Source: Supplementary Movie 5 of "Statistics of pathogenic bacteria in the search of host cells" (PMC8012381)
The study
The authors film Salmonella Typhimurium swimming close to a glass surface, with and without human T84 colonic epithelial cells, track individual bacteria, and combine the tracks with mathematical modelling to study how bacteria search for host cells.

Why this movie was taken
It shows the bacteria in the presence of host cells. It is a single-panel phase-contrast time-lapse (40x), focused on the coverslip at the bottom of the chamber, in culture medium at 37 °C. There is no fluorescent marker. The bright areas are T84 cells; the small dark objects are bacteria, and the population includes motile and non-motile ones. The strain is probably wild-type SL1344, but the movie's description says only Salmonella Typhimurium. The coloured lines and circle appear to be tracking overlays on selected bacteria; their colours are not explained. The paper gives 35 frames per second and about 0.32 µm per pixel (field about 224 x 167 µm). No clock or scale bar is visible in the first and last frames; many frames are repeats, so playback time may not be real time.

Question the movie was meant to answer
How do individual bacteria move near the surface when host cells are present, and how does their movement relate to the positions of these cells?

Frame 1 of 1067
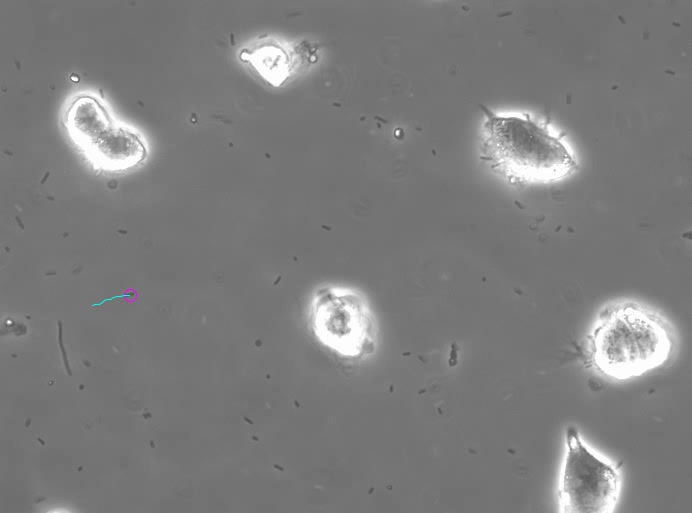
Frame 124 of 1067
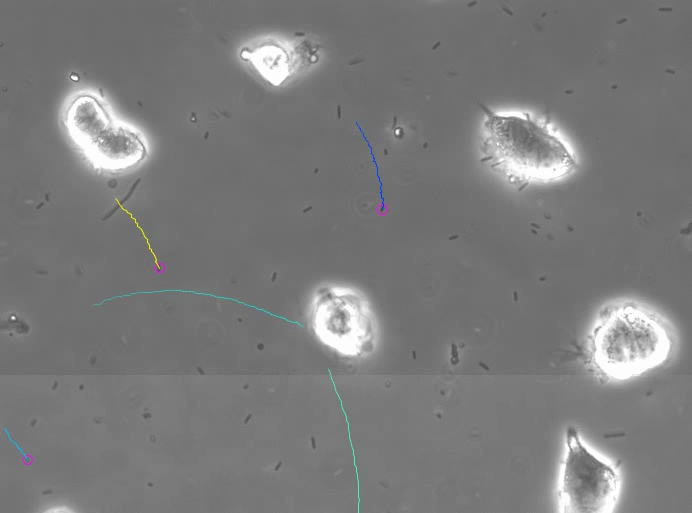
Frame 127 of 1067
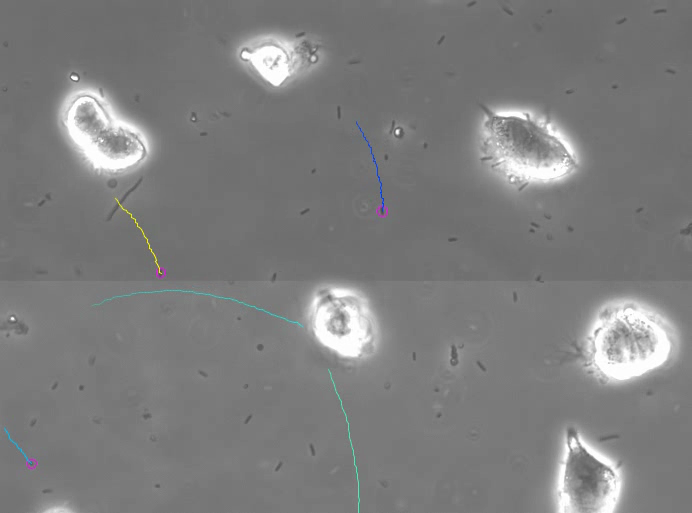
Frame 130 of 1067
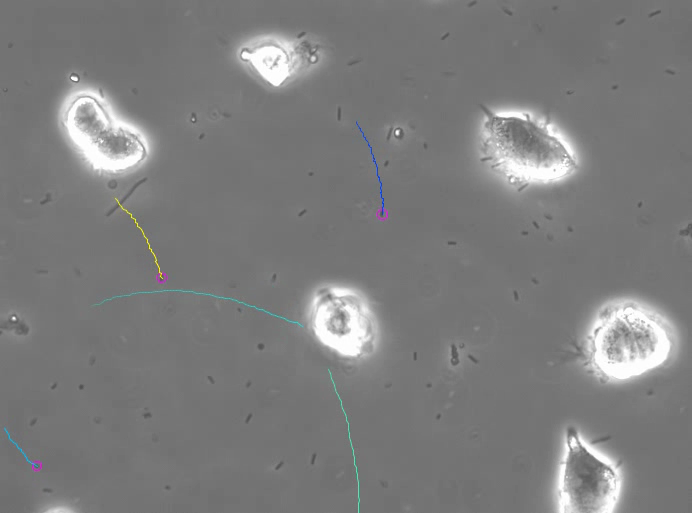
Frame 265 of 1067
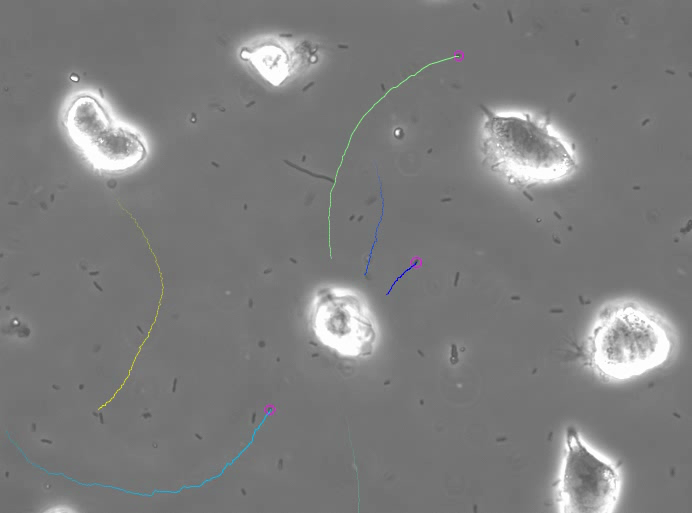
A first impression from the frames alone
The 'stationary' round body drifts toward the central T84 cell, mostly in the last fifth of the movie. My notes called this body stationary. Across the close-ups it moves about 13 µm toward the cell and about 6 µm up. Roughly 5 µm of the approach takes about 850 frames and about 8 µm takes the last 210, which cuts the gap to the cell from about 17 to 4-5 µm. The cell itself does not move. Part of this is shared with other loose bodies, but the approach looks two to three times larger than their drift. The excess could come from a thin host tether or retracting filopodium not visible in phase, flow stirred by swimmers, pushes from passing rods (one touches it near frame 508), or weak diffusion. The body may be an end-on bacterium, a spheroplast or debris.

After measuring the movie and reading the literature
Round particle's late drift toward a host cell
One round, roughly 2 µm particle among swimming Salmonella wandered like a passive particle for most of the movie and then moved steadily about 8 µm, ending next to a human cell; the run is real and exceeds shared drift, but it happened once, its cause was not seen, and nothing shows that the cell drew it in.

The cause of this event could not be tested: it happened once, no other movie opened contains host cells, and there is no label for membranes or flagella. What follows separates what is seen from what is inferred.

Seen: a round body of about 2.3 µm moves 13 µm right and 5.7 µm up while the central T84 cell stays still. For 850 frames it behaves as a passive particle, with diffusion near that of a free sphere if playback is 35 fps. In the last 216 frames it runs 8.3 µm to the right and ends beside the cell.

Some of this is shared. Loose objects drift up and right by about one pixel per 100 frames, and bright out-of-focus particles about three times faster. The final run is more than that. Over five equal windows and 129 windows of other unattached objects, 121 moved at most 15.2 px after drift removal and 8 evident swimmers moved over 49 px. The body's last window, 23.3 px, is the only one between. Its own first four windows moved 0.7-4.2 px. The run is as straight (0.88) as swimmers' paths (0.89-0.99), which leaves weak propulsion or an unseen carrier open. In shorter windows, 10 of 329 moved 15-30 px and were not sorted by type, so intermediate motion is not unique.

Attraction by the cell is not shown. The residual heads at 25 degrees, nearer the ambient drift (28) than the cell centre (12), so the cell is also roughly downstream. Windows of other loose objects within 60 px of cells (123) have no significant mean approach. No tether is visible. Visible contacts with rods end before frame 880 and give no net direction.

My own flow explanation has evidence against it: neighbours did not share the run, and the higher particles did not accelerate late. It remains the most likely option, at about 55%, because the body diffused freely beforehand and drifted downstream.

The source paper finds no bias of swimmers toward host cells and treats cells as obstacles; Figs 4 and 5 and Supplementary Figs 5-7 do not show this body. The nearest opened work reports long jumps of passive colloids among bacteria, driven mainly by contact. What remains is one run without visible contact.

Verdict: a confirmed single run of one body, excess motion supported, cause unknown, little general interest.

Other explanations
1. Weakly motile round bacterium, or a particle carried by an unseen attached bacterium: about 15%. For: straightness 0.88, speed about 1.2 µm/s (35 fps assumed), between passive objects and swimmers. Against: more than 400 kept frames of ordinary diffusion first; no attached rod seen.
2. Chance diffusion plus drift chosen after the fact: about 12%. For: object and window were picked for being striking; whole-movie residual 2.6 sigma; simulated chance per track 0.0007-0.004, before counting other objects. Against: 1 of 122 non-swimming windows, 4.9 sigma with a gap below it; MSD superdiffusive late.
3. Thin host tether or retracting filopodium: about 7%. For: ends beside the cell, persistent. Against: no line visible, though phase may miss one; free diffusion earlier; heading nearer the drift; fast for filopodial retraction (general knowledge).
4. Contact pushes by visible rods: under 5%. Contacts are detected at frames 249-273, 513, 599-613, 663-689, 857, 863 and none after 880; the detector catches contacts visible by eye (near 509, 611, 861). Mean x motion near contacts is zero, 0.095 px per kept frame otherwise.
5. Stage, tracking, splice artefact: excluded. Contrast rises 15 to 22 late, so the height probably changed; an earlier rise (frames 480-640) brought no run.
The rest (about 6%) is unassigned.

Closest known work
Nearest opened: PMC11509676 (passages). Colloids among swimming Serratia make jump-like large displacements, mostly from contacts and entrainment. Same: a rare long run of a passive particle among swimmers. Different: air-water interface, contact-driven; here no contact was seen in the run, and it ended beside a host cell. What is left as new is one unexplained, contact-free-looking run near a host cell.
PMC7997990 (passages): theory of flows from active surfaces, including feeding currents. A possible mechanism, not measured here.
PMC3406100 (passages): near-surface swimming explains Salmonella target choice; non-motile mutants dock poorly. About bacteria, not passive bodies.
PMC4992151 (abstract only): entrainment of micro-objects by algae.
PMC8012381 (source, opened in passages): no bias of swimmers toward cells.
The filopodia search (titles and openings) gave no particle-capture match.

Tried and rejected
Stage drift (stuck specks, cells). Visible rod contacts as driver. Coherent local flow: not found; a rod 48-61 px away moved -11 then -9 px in x while the body moved +7 each time, though that rod may be active. Late speed-up of the fluid: not found in bright out-of-focus particles. General approach to cells: not found. My first version said chance was 'a few percent' after correction and gave motility 8%; the count in a check lowers the case for chance and raises motility. Failed and unused: a check (memory), the cell registration in a check and two misplaced seeds there; those specks were recovered in a check.

